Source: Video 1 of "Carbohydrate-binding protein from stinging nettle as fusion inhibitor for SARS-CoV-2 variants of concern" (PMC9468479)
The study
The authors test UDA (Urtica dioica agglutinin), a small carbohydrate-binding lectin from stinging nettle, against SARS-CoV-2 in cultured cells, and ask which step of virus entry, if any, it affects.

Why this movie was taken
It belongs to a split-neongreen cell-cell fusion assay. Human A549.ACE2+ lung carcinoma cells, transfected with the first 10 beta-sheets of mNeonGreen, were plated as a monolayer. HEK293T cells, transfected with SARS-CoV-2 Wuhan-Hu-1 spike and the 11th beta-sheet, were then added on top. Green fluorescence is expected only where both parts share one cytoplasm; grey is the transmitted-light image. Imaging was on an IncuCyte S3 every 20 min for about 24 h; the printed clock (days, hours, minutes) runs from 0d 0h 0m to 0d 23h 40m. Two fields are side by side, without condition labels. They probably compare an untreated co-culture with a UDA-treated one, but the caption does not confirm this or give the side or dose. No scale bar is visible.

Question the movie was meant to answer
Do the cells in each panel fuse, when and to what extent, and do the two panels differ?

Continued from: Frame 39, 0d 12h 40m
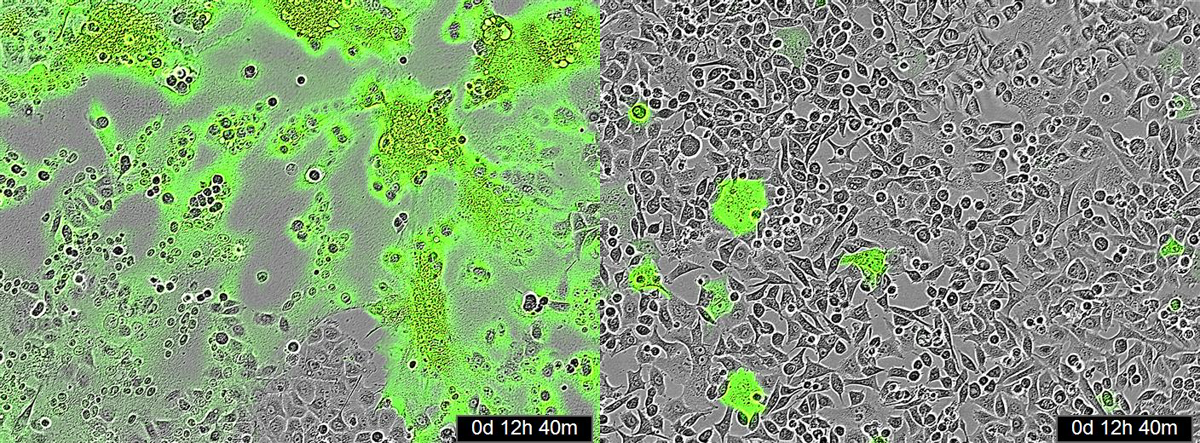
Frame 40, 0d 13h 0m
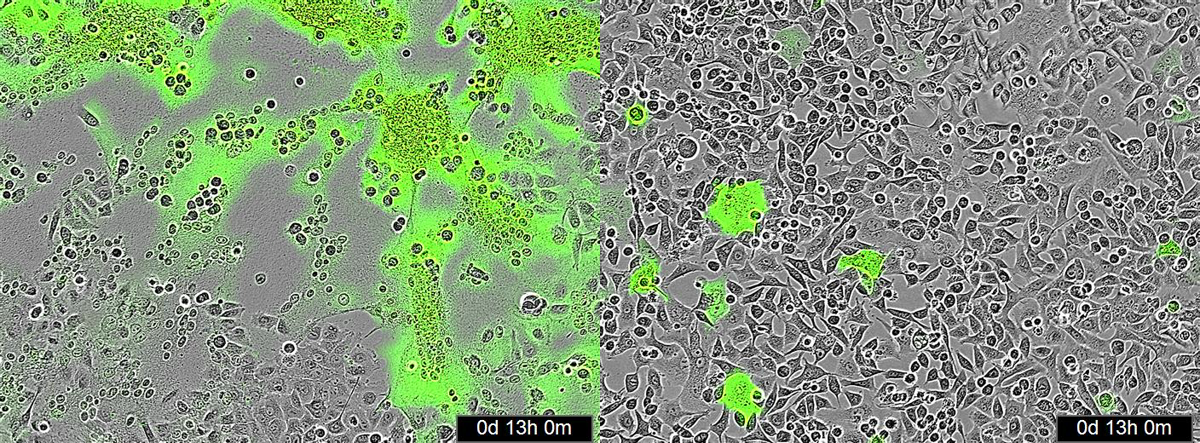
The left syncytia's collapse is spreading, and what remains in the failed areas looks more like a residue than a contracting sheet. Around the former oblique strip, bubbly shells disappear, leaving dark, sharply outlined bodies, most likely condensed nuclei, in nearly the same arrangement. The clear zones beside them also change little, as expected if the cytoplasm can no longer pull. mNeonGreen now forms a smooth haze between these clusters and falls by another two-thirds in the lower-left sheet, while the small isolated lobe loses nearly all its signal in one interval. Membrane permeabilisation with leakage explains this better than a focus shift, because the change persists and nuclei stay sharp, but the mode of death remains unknown. The upper-left island is below half its earlier signal and is already failing; the upper-right island loses its large bubbles and clear margins but stays bright.

The central patch still contracts: it rounds up, keeping a thin, taut tether toward the right-hand column, where clear gaps widen. Failure therefore remains staggered, moving from the lower left toward the upper right.

On the right, fused cells retain mNeonGreen and stay compact in an intact monolayer. That fits collapse as a consequence of extensive fusion rather than of culture conditions generally, although the panels probably also differ in treatment.

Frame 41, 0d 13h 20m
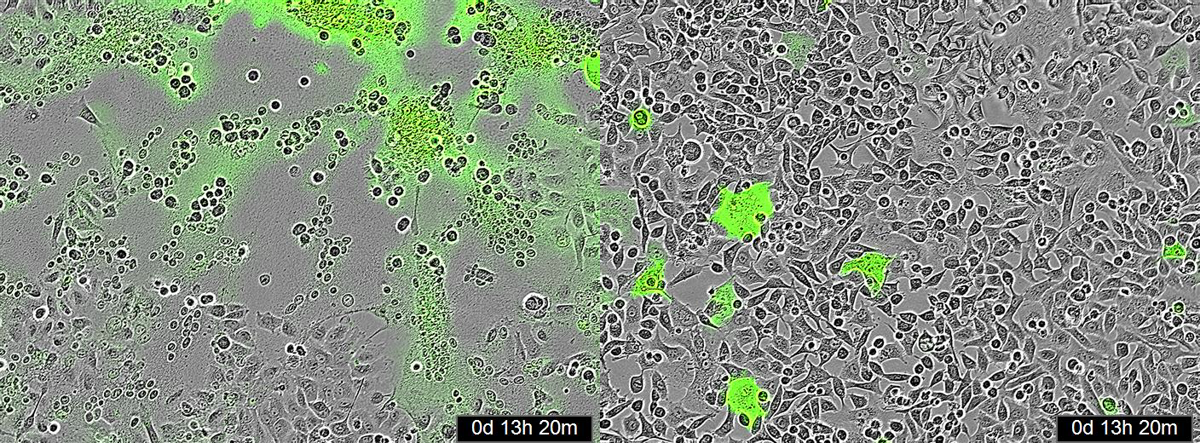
The left syncytium's failure now reaches its last strong masses. mNeonGreen falls sharply in one interval across the central patch, the right-hand column and the cytoplasm around them, while the column's nuclei barely move. Loss without displacement fits soluble protein escaping through a permeabilised membrane, not thinning by flow, although acid quenching could contribute. Their near-simultaneous loss suggests that patch and column still shared cytoplasm, or failed in parallel. The central patch also loosens, as expected once contraction stops. Only the top-centre mass and a spot at the right edge stay bright, so failure remains staggered.

As the glow clears, flat and spindle-shaped cells with intact borders stand out at the right, so some unfused cells survive beside the collapse. The "taut tether" persists with a broadened, dark foot and may instead be an unfused cell's process.

On the right, fused cells keep their mNeonGreen and only reshape, arguing against an overall imaging change.

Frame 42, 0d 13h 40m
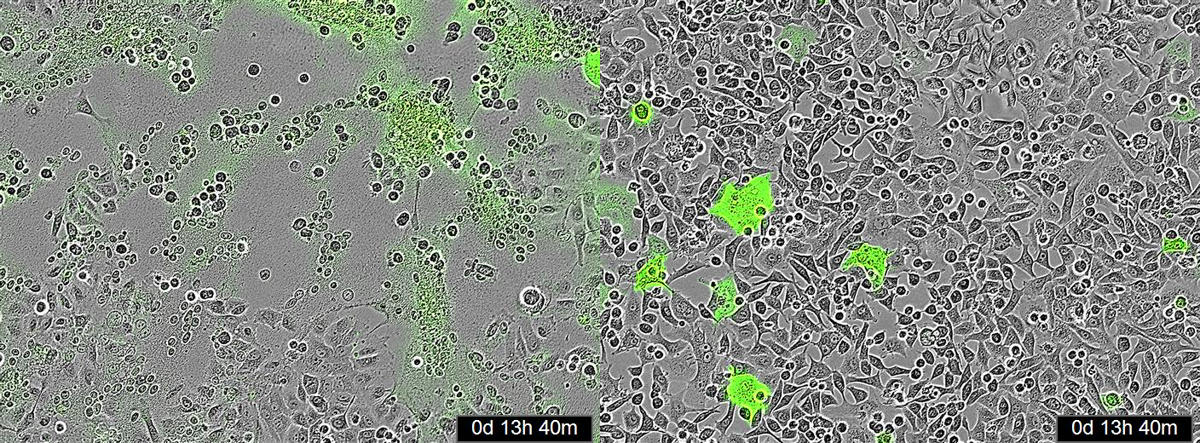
The left syncytia have now nearly all lost their soluble mNeonGreen. The top-centre mass, the last large bright one, dims sharply, and the smooth haze between the masses fades faster than the granular residue. Its nuclei and clustered round bodies keep almost the same arrangement, as expected of leakage from a wreck that no longer contracts. The weak signal left in the granular patch and column may be protein trapped or aggregated among debris, although autofluorescence of dying material could contribute. The small, sharply bounded unit at the right edge stays bright, so it probably has its own intact membrane, separate from the failed compartments.

Bordered, flat cells beside the column and along the bottom persist without strong signal, so death still appears to follow syncytium membership rather than being transmitted to neighbours.

On the right, fused cells stay bright and compact. The flat multinucleate patch at the left edge, dark until about 10h, now fluoresces clearly while its borders hardly change. Its cells had lost their borders by about 3h, so this signal dates the meeting of the reporter halves, not the first fusion. Some fusion on the right was therefore silent for hours.

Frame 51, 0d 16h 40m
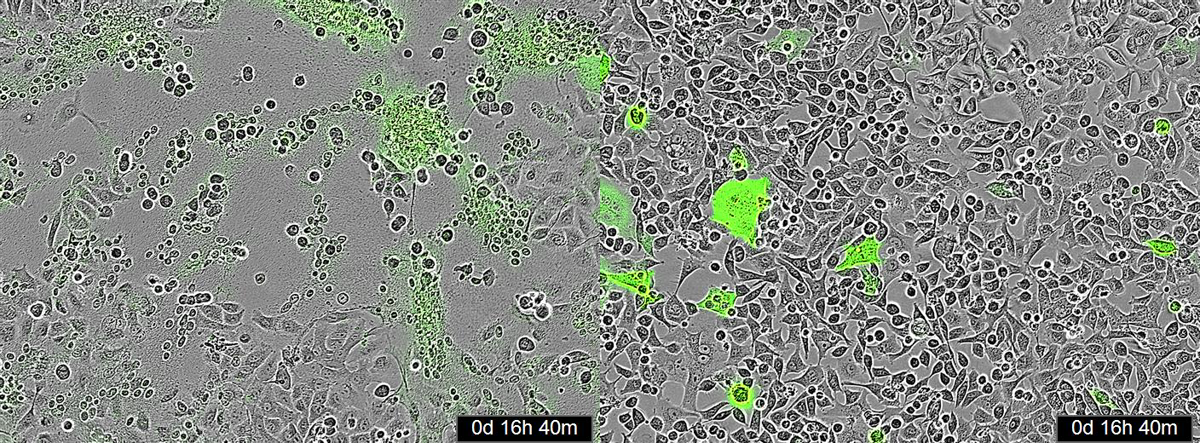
The left syncytia have settled into inert remnants. The remaining haze thins, especially around the column, while a granular signal persists in the central patch for three hours and the dark nucleus-like bodies barely change arrangement. That stability favours trapped or aggregated mNeonGreen, or autofluorescent debris, over continuing leakage. The sharply bounded unit at the right edge dims slowly rather than abruptly, so it has not failed like the others. Around the remnants, bordered cells without strong signal spread broad, flat bodies, most clearly along the bottom and beside the column. These survivors are probably exploiting freed substrate.

On the right, the multinucleate patch at the left edge keeps brightening, by roughly two-thirds since 14h, without enlarging: mNeonGreen is still assembling in an old shared cytoplasm. Small faint units above the largest fused cell and farther right suggest a few late fusions, and a bright unit moves in at the panel's left edge. The large lower unit stays broad and lobed until 15h 40m, contracts by 16h 0m, turns frothy at 16h 20m and becomes round by 16h 40m while keeping some mNeonGreen. Blebbing early in death fits the froth better than ordinary mitotic rounding, but neither is proven. The other larger units remain spread and compact, so fusion stays restricted.

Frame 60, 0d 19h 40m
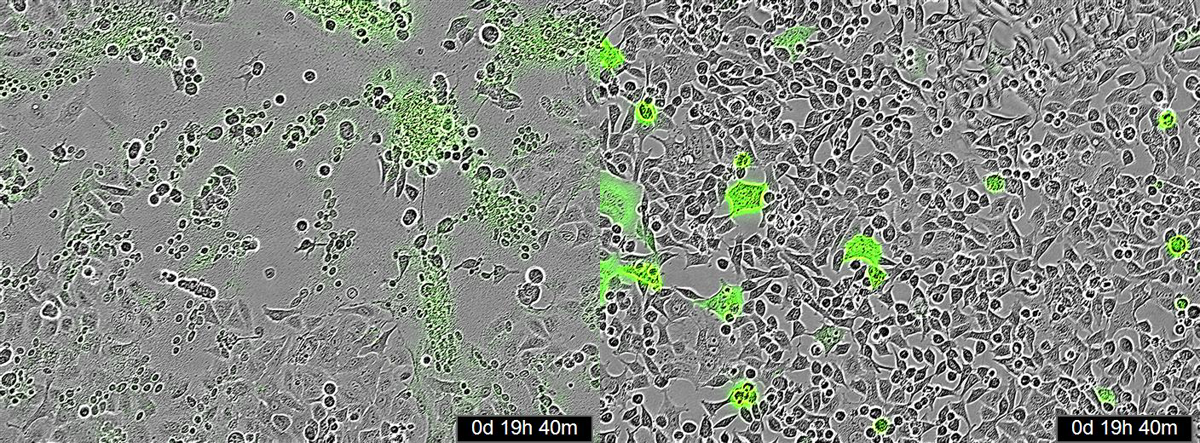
In the right panel, the larger fused units are now contracting while keeping their cytoplasm enclosed. The largest holds its broad shape until about 17h 40m, then draws in stepwise, its edges turning concave between pointed corners and leaving smooth gaps around it. Actomyosin tension pulling between a few adhesions probably explains this, as it did earlier on the left. The small unit above it and two farther right become rounded or knobbly, so stress from fusion may be emerging late. The lower unit does not stay a smooth sphere: from about 17h 20m it resolves into a tight cluster of small round bodies without cleaving into two daughters. Blebbing or fragmentation of a dying cell fits this better than mitosis, although several nuclei or attached cells are possible. It remains fluorescent, so leakage is not complete. One more faint unit appears late, and neighbours remain separate.

On the left, the remnants barely change, while spindle-shaped cells gather and elongate below the central patch, probably survivors migrating. The sharply bounded unit at the edge of the field still holds part of its signal six hours after the general collapse. It is distinct from the bright unit across the seam, which entered the right field only around 16h.

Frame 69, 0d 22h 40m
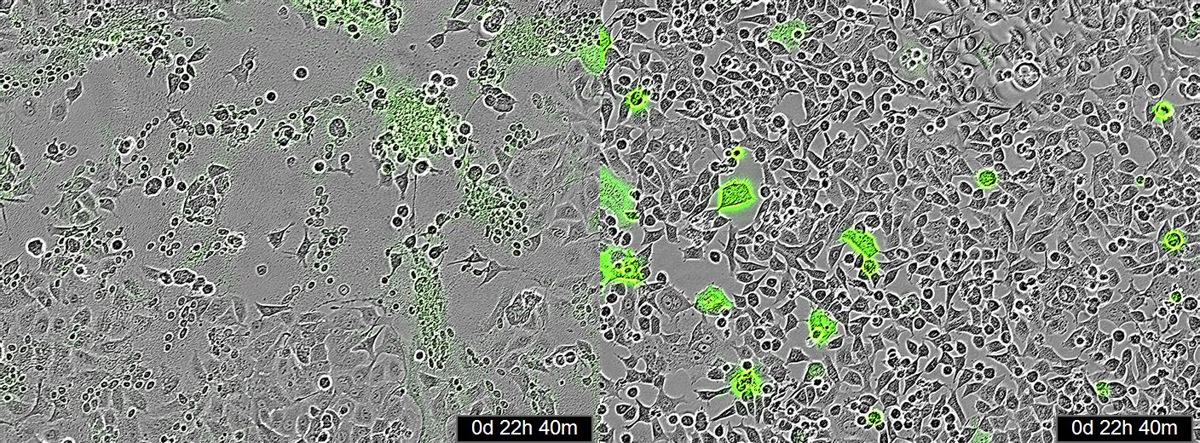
In the right panel, fused units show that contraction can be reversible, while a few new ones still form. The unit left of the lower centre draws in its long process, becomes a smooth sphere at 21h 0m and a knobbly, two-lobed body at 21h 20m, then is angular again by 21h 40m and broadens. It keeps its mNeonGreen throughout, so contraction here is not a terminal collapse like that on the left; brief rounding followed by lobing could also be a mitosis that failed to separate. The lower unit remains a cluster of several round bodies, which loosens and gains a spiky outline. They may be nuclei of a small syncytium, attached cells or blebs of a dying one, so its viability is unsettled.

To its upper right, a formerly faint unit brightens steadily without enlarging much, as expected of mNeonGreen maturing after a late, contained fusion. Fainter units appear below it and at the bottom edge. The small unit above the largest one shrinks to a bright remnant and probably is dying.

On the left, granular remnants hardly change while star-shaped and flat cells, mostly without signal, spread into cleared ground, consistent with survivors recolonising it.

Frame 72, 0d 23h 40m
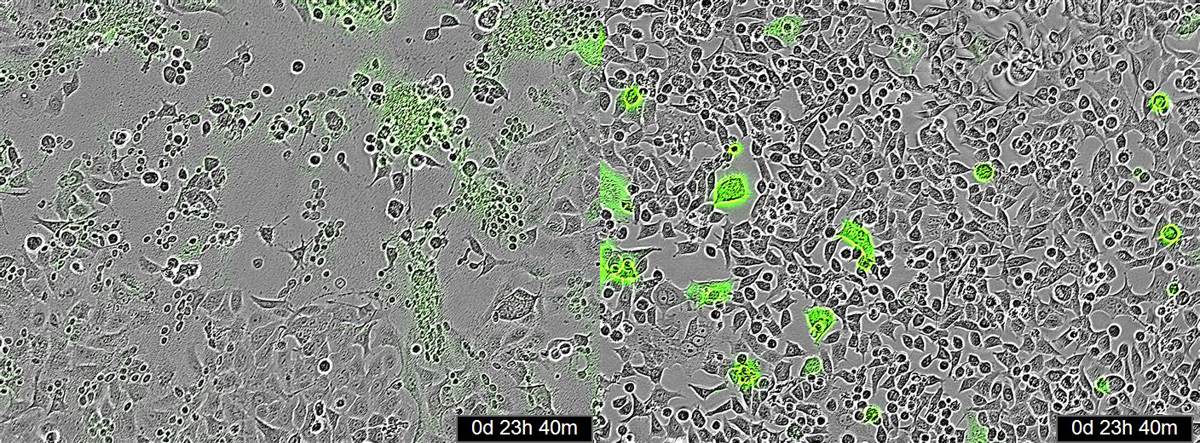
In the right panel, a fused unit completes its recovery from contraction. The unit left of the lower centre, knobbly at 21h 20m, extends a pointed process by 23h 0m and flattens into a broad, angular sheet by 23h 40m. It keeps its mNeonGreen, so its cortex and adhesions still work and its membrane appears sealed. It now abuts a large flat neighbour that stays dark, though one hour of contact is too short to prove resistance to fusion. Other fused units only reshape, and no new one clearly appears. Below, a flat granular area holds several nuclei without visible borders or signal; it may be thin, overlapping cells or a syncytium lacking one reporter half. The left-edge patch, dark for hours before it glowed, shows that such unlabelled fusion does occur in this field.

On the left, the remnants persist while survivors reshape around them.

Over the movie, the left field fused early and extensively, then collapsed; the right formed scattered, contained fusions, some of them silent. This fits UDA on the right limiting spike-driven fusion, but unlabelled panels cannot confirm that or identify the step blocked.

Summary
Spike on HEK293T cells binds ACE2 on A549 cells and drives membrane merger; once cytoplasms mix, the two mNeonGreen parts assemble and fluoresce. Both fields started as separate cells without signal at 0h 0m. On the left, signal appeared by 0h 20m, and by 3h much of the monolayer had become multinucleate sheets. mNeonGreen then accumulated while fusion slowed. From about 7h 40m the syncytia opened nucleus-poor clear zones and drew their contents into dense masses, probably through actomyosin tension. Blebs or vacuoles appeared from 12h 0m. Between 12h 40m and 13h 40m, mNeonGreen fell region by region, first at the lower left and last at the top centre, while nucleus-like bodies condensed and then stayed in place, suggesting membrane permeabilisation and death. Granular remnants persisted to 23h 40m, while bordered, mostly unlabelled cells spread around them. On the right, a few compact units fused early and others lit up later. One small multinucleate patch lost its borders by about 3h but stayed dark until about 10h. Some units contracted, and one clearly respread; the monolayer stayed largely intact.

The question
Cells fuse in both panels, but to very different extents. The left fuses within the first hour and extensively by 3h, with signal across most of the field at 8h 40m; the right shows only scattered, contained units, covering about 3–4% of the field at 8h 40m and 12h 0m. The movie answers clearly whether fusion occurs, roughly when on the left, and that these two fields differ. It answers extent and timing only partly, because brightness also reflects dilution, maturation, thickness and leakage, and because the dark patch on the right fused hours before it glowed. Whether UDA causes the difference remains unproven: the panels are unlabelled, with one field each. A treated right panel would fit incomplete inhibition, without identifying the blocked step.

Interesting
1. The left syncytia bubble from 12h 0m, then lose mNeonGreen in a staggered way while nuclei barely move (12h 40m–13h 40m); one sharply bounded unit at the edge keeps its signal. Other spike–ACE2 syncytia form membrane bubbles, tend to rupture at about 12 h and die by caspase-9/GSDME pyroptosis (PMC8384103), so this may be similar. I am fairly confident of permeabilisation, but not of the mechanism. Adding a membrane-impermeant DNA dye, measuring LDH release and inhibiting caspases or gasdermin would test it.

2. Some left-hand cells stay unfused beside the syncytium, and one divides at 9h 20m–9h 40m; others later spread near the remnants. They may have low surface ACE2 or little cleavage of spike at their contacts. Their persistence is clear, the cause is a guess. ACE2 staining, lineage tags and rechallenge with fresh spike-bearing cells would help.

3. One right-hand fused unit contracts and respreads with mNeonGreen retained (21h 0m–23h 40m), whereas the large left syncytia collapse. Tolerance may depend on syncytium size. This recovery is convincing; size dependence is speculative, since treatment may also differ and at least two other right-hand units may be dying. Diluting spike-bearing cells without lectin, then tracking nuclear number, contractility and dye uptake, would separate these.

